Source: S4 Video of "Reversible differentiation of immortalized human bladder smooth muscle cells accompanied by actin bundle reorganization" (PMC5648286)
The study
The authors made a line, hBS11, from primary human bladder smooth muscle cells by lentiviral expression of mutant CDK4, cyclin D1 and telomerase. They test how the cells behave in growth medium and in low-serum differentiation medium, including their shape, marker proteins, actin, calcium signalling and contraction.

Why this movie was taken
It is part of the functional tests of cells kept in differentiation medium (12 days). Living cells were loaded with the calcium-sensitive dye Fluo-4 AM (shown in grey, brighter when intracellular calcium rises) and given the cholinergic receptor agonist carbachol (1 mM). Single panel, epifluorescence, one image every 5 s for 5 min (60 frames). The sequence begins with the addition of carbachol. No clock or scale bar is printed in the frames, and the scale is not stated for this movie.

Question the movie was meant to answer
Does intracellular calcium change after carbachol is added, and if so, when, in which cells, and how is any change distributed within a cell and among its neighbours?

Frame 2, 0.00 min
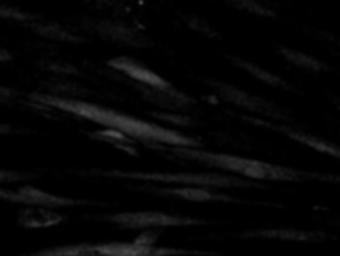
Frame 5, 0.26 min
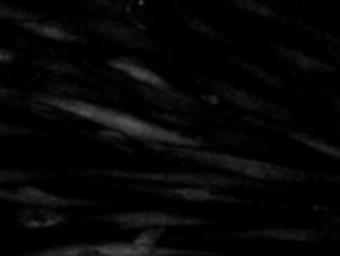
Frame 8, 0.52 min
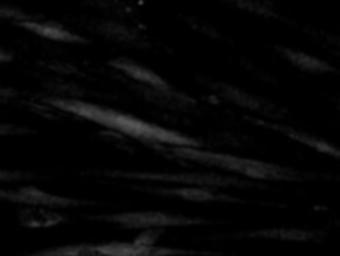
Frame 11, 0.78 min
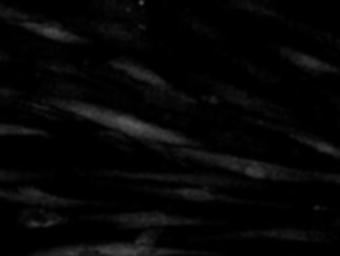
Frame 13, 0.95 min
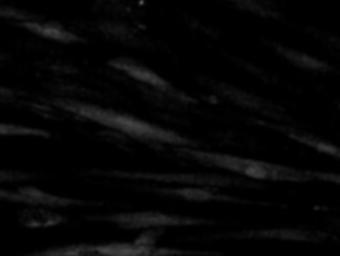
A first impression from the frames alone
Two neighbouring slivers separated by a dark gap brighten and fade together twice. The notes treat this as one small cell, but the close-ups show two short parallel bright bodies. Both are bright in frame 2, both are dim by frame 5, both return in frames 35-36 and fade together by about frame 41. This is the only adjacent pair that repeats in step, in a field otherwise described as unsynchronised. They may be two parts of one cell joined out of focus or partly hidden under the central spindle, or a truly coupled pair. The dark gap could also be a dye-poor region or an overlying structure.

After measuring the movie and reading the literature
Two flashing slivers are probably one cell
Two thin streaks that flash nearly together after carbachol look more like parts of one partly dim muscle cell than a coupled pair, but a small repeated delay between them leaves two joined cells possible.

The tests that would settle this, a membrane label, gap-junction block and faster imaging, do not exist for this movie, and one test I could run came out partly against my reading. What follows concerns one pair of slivers in one movie.

The observation holds. Both slivers are bright when the movie opens, dim by frame 5, bright again at frames 36-37 and faded by frames 41-42. Their frame-to-frame changes correlate at 0.76. Shifting one in time gives at most 0.23, and none of 55 pairs of different cells exceeds 0.37. Six pairs of neighbouring structures reach at most 0.30 at any lag tried. Two details change: only one of the two named events includes a visible rise, and two small shared bumps were missed.

They are not exactly in step. The lower sliver leads in 4 of 4 events. A map of the one complete large rise shows a gradient from the lower right to the upper left. Position along the long axis explains 81% of the timing, and knowing which sliver a pixel belongs to adds 4%. That favours a single small cell crossed by a calcium rise, with something making part of it look dark.

I first wrote that the delay disappears where the slivers overlap lengthwise. That was too strong. In the main event half-rise times there have no fixed order in three positions, but by whole-window lag or half-fall the upper is still later by 0.2 to 0.95 frame in 4 of 4 events. The regression gives the opposite sign, lower later by 0.40 frame. These disagreements are below one 5 s frame, the two bumps are faint, and blur can smooth a step into a gradient. So I lower a single cell to about 70% and raise two closely joined cells to about 23%.

The authors' phase picture of this field shows parallel lines at the site. They fit folds in one cell or two thin cells equally well, and an arrow covers part of the place. Connexin 43 in this line and known coupling of cultured human bladder muscle cells make coupling plausible, but nothing here tests it. What makes the gap dark is also untested.

The paper already reports calcium running along cells and then to a neighbour, for two other cells; the upper sliver is visible but unlabelled in Fig 4B. What is left is that this structure's large rise runs opposite to the legend's left-to-right direction, in 1 of 1 complete rises. Agonist-evoked rises in detrusor cells are known. The finding is real, ordinary and not decidable from this movie.

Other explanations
1. Two closely coupled cells, about 23%. For: a small lower-first delay in 4 of 4 events even at matched position; parallel lines in phase; connexin 43 in this line. Against: half-rise order at matched position is inconsistent (3 bins, mixed sign) and one axial gradient fits most timing. Coupling itself is untested.
2. Scatter from the bright upper body, about 2%. Against: the lower has its own profile peak (35, valley 13 at f2) and leads.
3. Focus, lamp or display change, about 1%. Against: central spindle r 0.09, lower horizontal cell -0.23.
4. Two unlinked cells by chance, about 4%. Against: 0.76 v shift maximum 0.23; 4 of 4 events shared.
Bleaching cannot explain the return at f35-37; the whole field does fall from 5.8 to 4.4.
Signal from cell #2: it reaches half-rise at f31-32, before the slivers, but has no clear peak at their f25-27 bump; changes correlate 0.32-0.34. Not shown.

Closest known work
Nearest: PMC5648286 (source; passages and figures opened). Same movie, reports a rise along a cell and on to a neighbour, for cells #1 and #2. Left as new: only that this unlabelled structure behaves likewise, in the opposite direction.
PMC7021722 (passages opened): mouse detrusor slices, Fluo-4, cholinergic agonist; transients and oscillations in single cells. Differs in tissue; no split-looking cell.
PMC3107230 (passages opened): dye recovery shows cultured human bladder muscle cells are coupled; no calcium pairs.
PMC4978975 (passages opened): electrical coupling and intercellular calcium waves in vascular muscle cells, lost in the model when coupling is zero; other cells and stimulus.

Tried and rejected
- My earlier claim that the lag vanishes at matched position: withdrawn. It holds for half-rise in the main event only; whole-window lag or half-fall leaves the upper 0.2-0.95 frame later in 4 of 4 events, while the regression gives the opposite sign.
- Correlation as proof of one cell: dropped, 10 same-cell pairs range from -0.18 to 0.62.
- Hand-off from cell #2: early in the large event, absent at f25-27.
- Bleed-through and global change: rejected.
- S3 fork as control: too dim.

